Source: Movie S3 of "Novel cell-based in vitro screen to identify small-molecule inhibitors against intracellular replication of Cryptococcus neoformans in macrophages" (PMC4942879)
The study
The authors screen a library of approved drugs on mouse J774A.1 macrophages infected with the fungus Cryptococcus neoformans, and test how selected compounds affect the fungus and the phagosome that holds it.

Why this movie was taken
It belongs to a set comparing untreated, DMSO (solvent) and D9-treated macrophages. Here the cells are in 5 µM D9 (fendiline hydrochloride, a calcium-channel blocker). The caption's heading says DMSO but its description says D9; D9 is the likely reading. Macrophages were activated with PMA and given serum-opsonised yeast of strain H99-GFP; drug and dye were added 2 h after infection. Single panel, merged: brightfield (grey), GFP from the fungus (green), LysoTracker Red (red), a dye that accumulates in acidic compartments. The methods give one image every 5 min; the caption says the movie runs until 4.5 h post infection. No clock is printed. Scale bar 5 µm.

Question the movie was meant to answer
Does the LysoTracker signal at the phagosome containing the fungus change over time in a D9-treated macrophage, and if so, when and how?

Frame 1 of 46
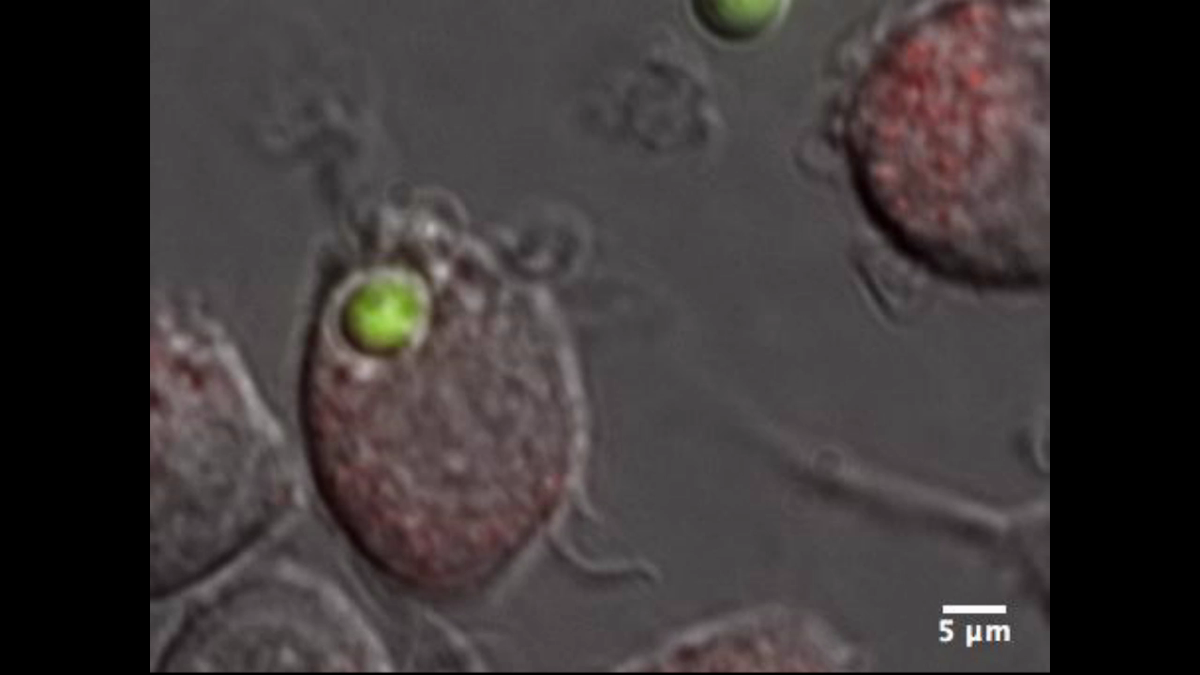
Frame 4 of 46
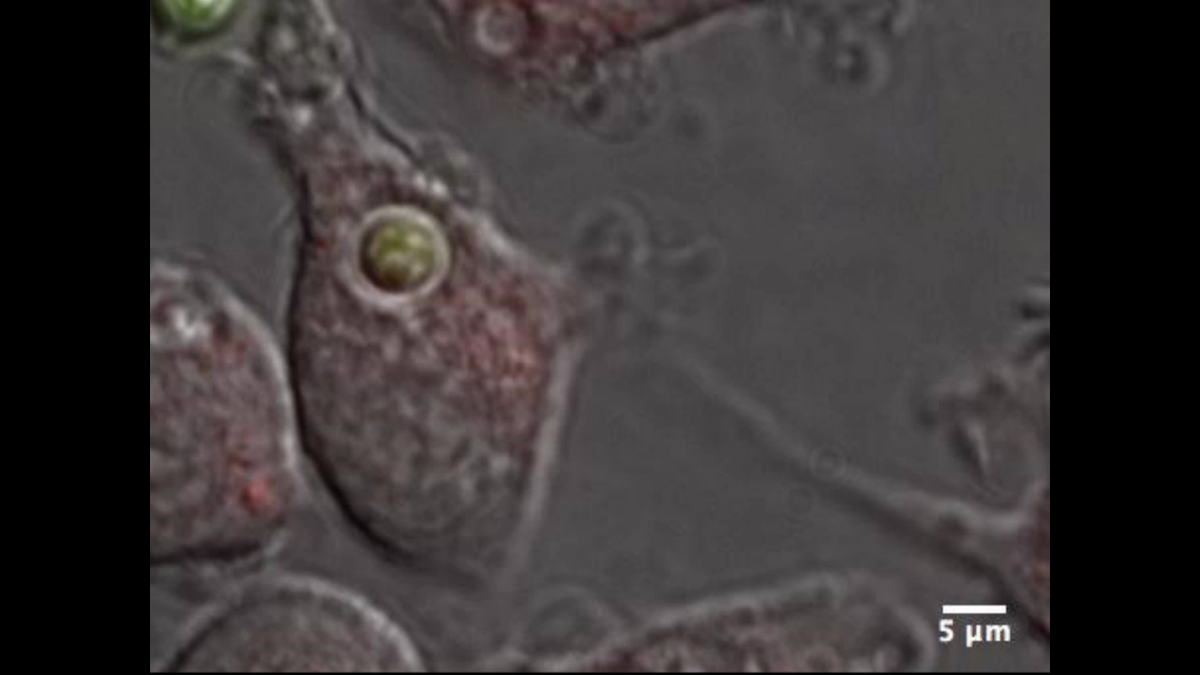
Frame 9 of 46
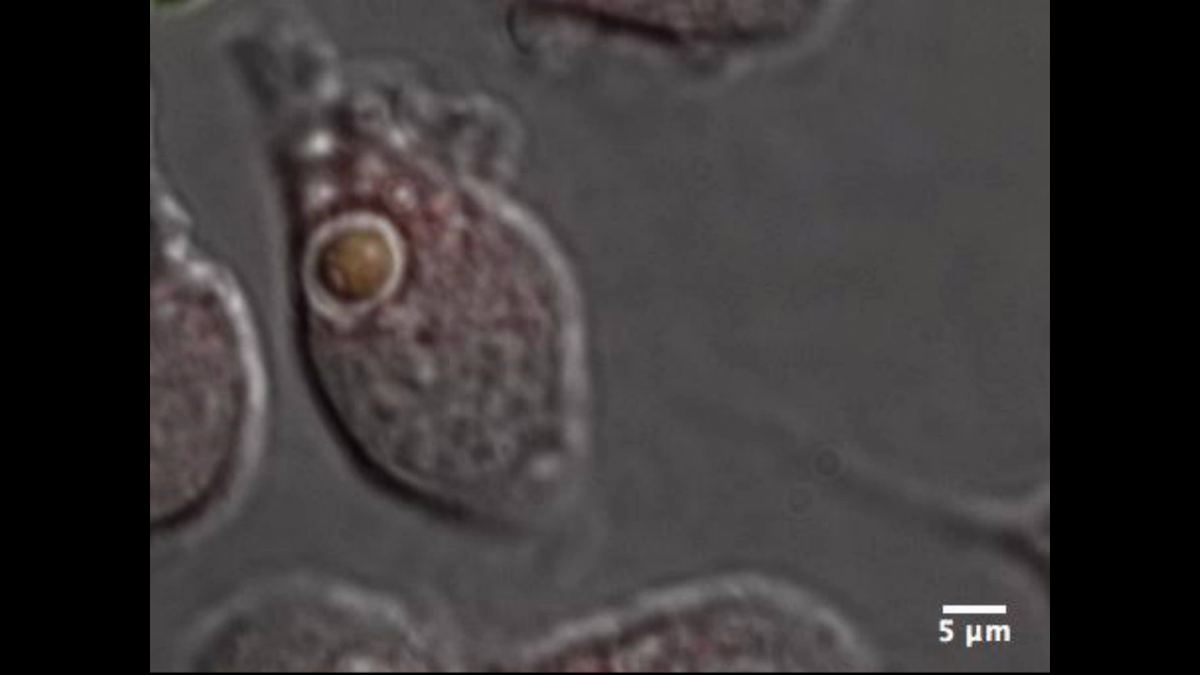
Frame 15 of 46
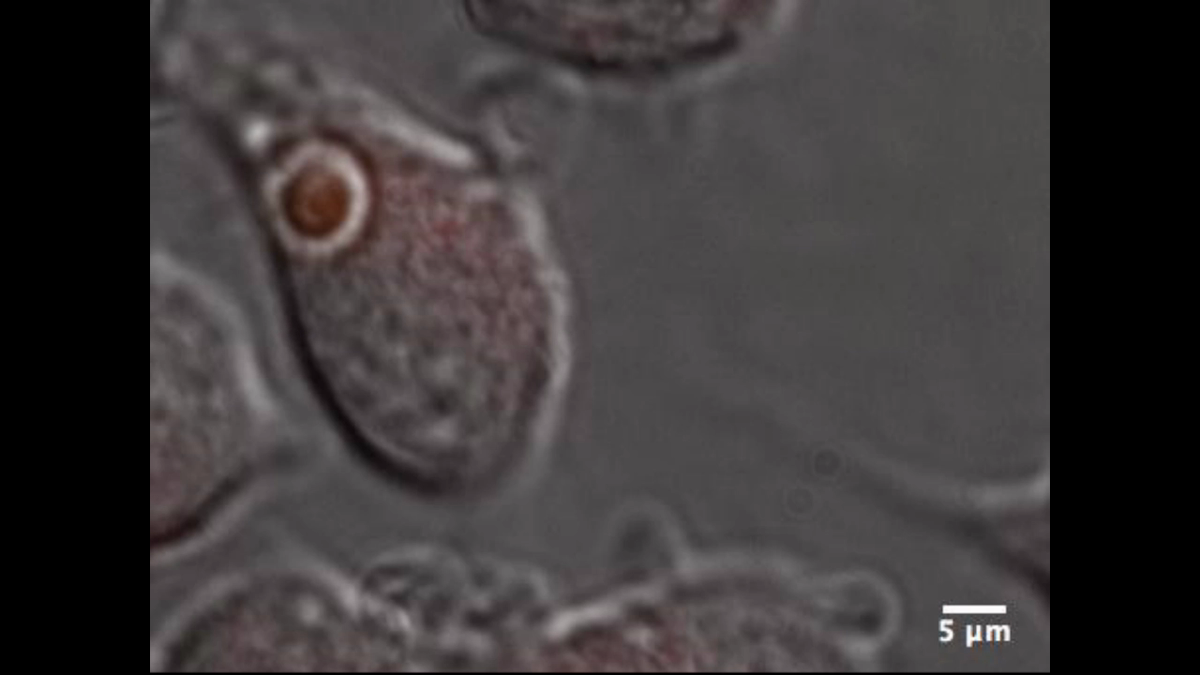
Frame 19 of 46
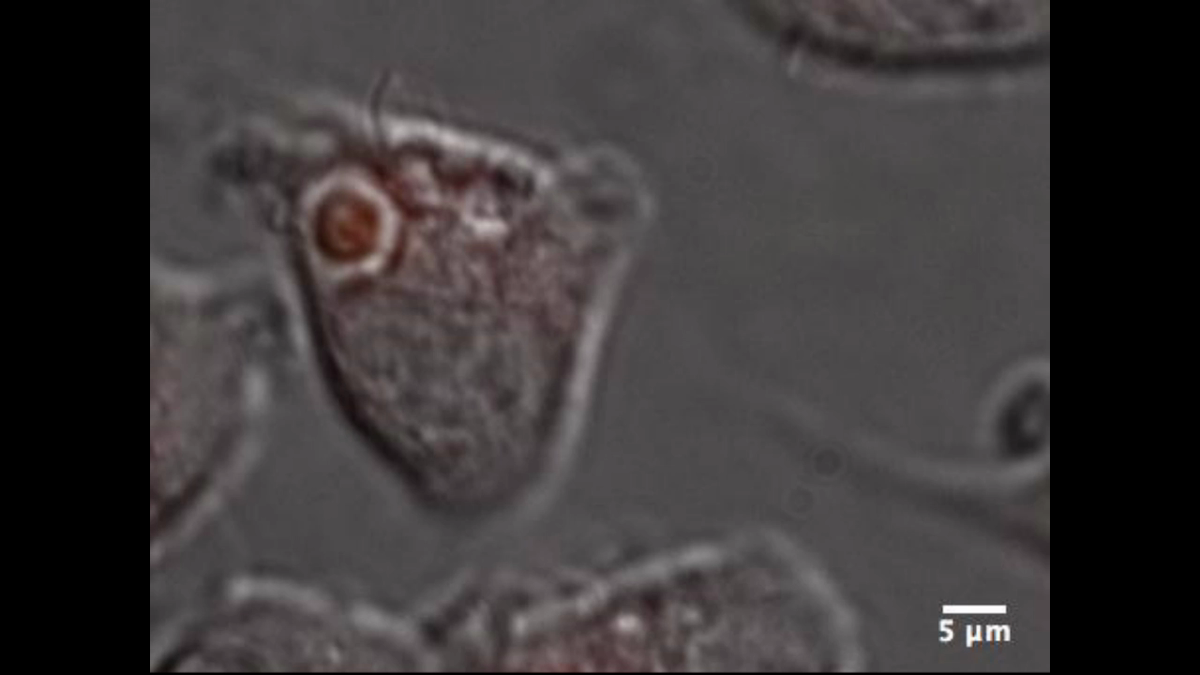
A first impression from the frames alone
Fungal GFP collapses in one interval, before LysoTracker enters the yeast. Seen: GFP slips by about a fifth over frames 1-3, then falls to under a third of its starting level by frame 4 with the yeast's outline intact. LysoTracker is then only slightly above the cytoplasm, and its main rise comes in frames 7-12. GFP never recovers. Known: GFP is quenched by acid, and live yeasts hold their cytoplasm near neutral. Inference: a threshold failure (membrane permeabilisation, or loss of proton pumping) struck the fungus first and dye entered later, so fungal damage may precede the acidic label rather than follow it. The DMSO and untreated movies reported in the notes keep GFP, but this is one yeast.

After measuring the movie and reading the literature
Yeast loses its glow before filling with dye
In one drug-treated macrophage, one swallowed fungus abruptly lost most of its green fluorescence and, at about the same moment, stopped looking darker than its surroundings in an acid-seeking red dye, which then filled it over the next eight or so images.

The question is whether this fungus fails before the macrophage's acid dye reaches it. The needed tests of cause (a death dye, a pH-stable partner protein, raw z-stacks, more yeasts) are absent. There is one D9 yeast, so everything below is one event.

I tracked the yeast, used the blue channel as brightfield and separated the colours. Extracellular yeasts show that the green display colour carries 57-59% of its value in red, so a bright yeast looks red when it is not.

GFP is 108, 107, 86, then 34 in frames 1-4, holds near 23 in frames 6-11 and never returns. The outline persists, sharpness does not fall, and free yeasts stay green. The earlier 20% slip is ordinary: control tracks dip 18-27% and recover. The lasting 60% step is not: 0 of 2 control tracks shows one.

The dye's timing corrects the first reading. In frames 1-3 the yeast is darker in dye than its surroundings, like the control yeasts. In the interval of GFP collapse that deficit ends, in all 12 settings tried. Dye then climbs to about 50 by frames 11-12, half of it by frames 7-8. So GFP loss precedes dye filling, but not clearly first dye entry. Against this, the dye step itself (+10) is smaller than later jitter of 12-17 units, and red granules move over the same interval; only the lasting change of sign is secure. No rim was seen first.

Barrier failure explains this most simply: acid dims GFP, exclusion ends, dye accumulates. Nearest in print, LysoTracker penetrates heat-killed Candida (PMC4324242); the source's own heat-killed yeasts are almost all positive. One GFP-negative yeast outside cells has no dye, so the label seems to need the phagosome too.

It does not follow that damage came before acidification. A thin acidic space could be too faint to see, and GFP quenching needs acid. D9 does not slow growth without macrophages (Fig. 3C), which fits a host-made insult, perhaps acid itself.

Fig. 4D's time labels imply the file omits about one image in six or seven, one within frames 1-6; the critical interval may be ten minutes.

Fig. 4D prints this yeast green, olive, then red, while the text discusses only LysoTracker positivity and leaves open killing or disabling. What is left as new is the order within one phagosome. Its value is a caution, for this yeast, that red may mark a breached fungus as much as a matured phagosome.

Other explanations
1. Phagosome acidifies first and acid overwhelms a still-living yeast's pH control, death later (about 0.25). For: D9 does not slow growth without macrophages (Fig. 3C) and extracellular yeasts here stay bright. Against: no dye rim seen before collapse. Not cleanly separable from barrier failure; both may be one sequence. Untested.

2. GFP leaks out or is digested rather than quenched (about 0.1). For: never recovers, slow late decline. Against: about a fifth remains as a plateau in frames 6-11 and no green cloud appears.

3. Focus, exposure or plane change explains the collapse (about 0.05). It can explain the earlier 20% slip (control dips 18-27% recover) and perhaps part of the dye step. It does not explain a lasting 60% step with sharp brightfield and bright extracellular yeasts.

4. Energy transfer from GFP to LysoTracker Red, or masking (under 0.05 as main cause). GFP is near its low plateau by frame 6 with dye about half its later level. It may add to the late decline.

5. Photobleaching: rejected; a step, and 0 of 2 control tracks decay this way.

6. File sampling: an omitted image at 3->4 would stretch the step from 5 to 10 min but not remove it.

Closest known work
NEAREST, PMC4324242 (opened, passages): Candida albicans in macrophages. SAME: phagosomes with dead fungi label faster and LysoTracker penetrates the dead particle. DIFFERENT: cells killed beforehand, no fungal GFP loss timed, no drug. LEFT AS NEW: the order within one phagosome, GFP collapse then dye filling, in one D9 yeast.

PMC4006850 (opened, passages): Candida glabrata; viable yeasts in poorly acidified phagosomes, heat-killed in acidified ones, with LysoTracker and GFP yeast. No within-cell order in passages read.

PMC5508861 (abstract only): Aspergillus FLARE conidia; protein expressed by live conidia plus an external label report viability. Related principle.

PMC11050866 (opened, passages): C. neoformans in J774 with heat-killed controls and LysoTracker; no GFP collapse in passages read.

PMC9538179 (opened; only its reference list matched): phagosomal pH for C. neoformans, so not excluded as a closer match.

PMC4942879 (source, opened): heat-killed and amphotericin positivity already links dead fungus to dye.

No other paper surfaced in eight searches of titles and abstracts reported this order; that is weak evidence of absence.

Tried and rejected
Raw R-B as dye signal: rejected, GFP's display colour leaks 57% into red. My own first statement that +10 at 3->4 is the largest dye step of the series: wrong, withdrawn. The 20% slip in frames 1-3 as an early phase: not accepted, within control dips. Focus or exposure as the cause of the GFP drop: rejected. Dye rim before filling: looked for, not seen. Outer-ring radius as shrinkage: too noisy. Locating the omitted image by periodic frame differences: not decisive. DMSO yeast's early red (frames 1-8): dye lies around it; the interior exceeds surround in 2 of 62 frames, by at most 1.9.

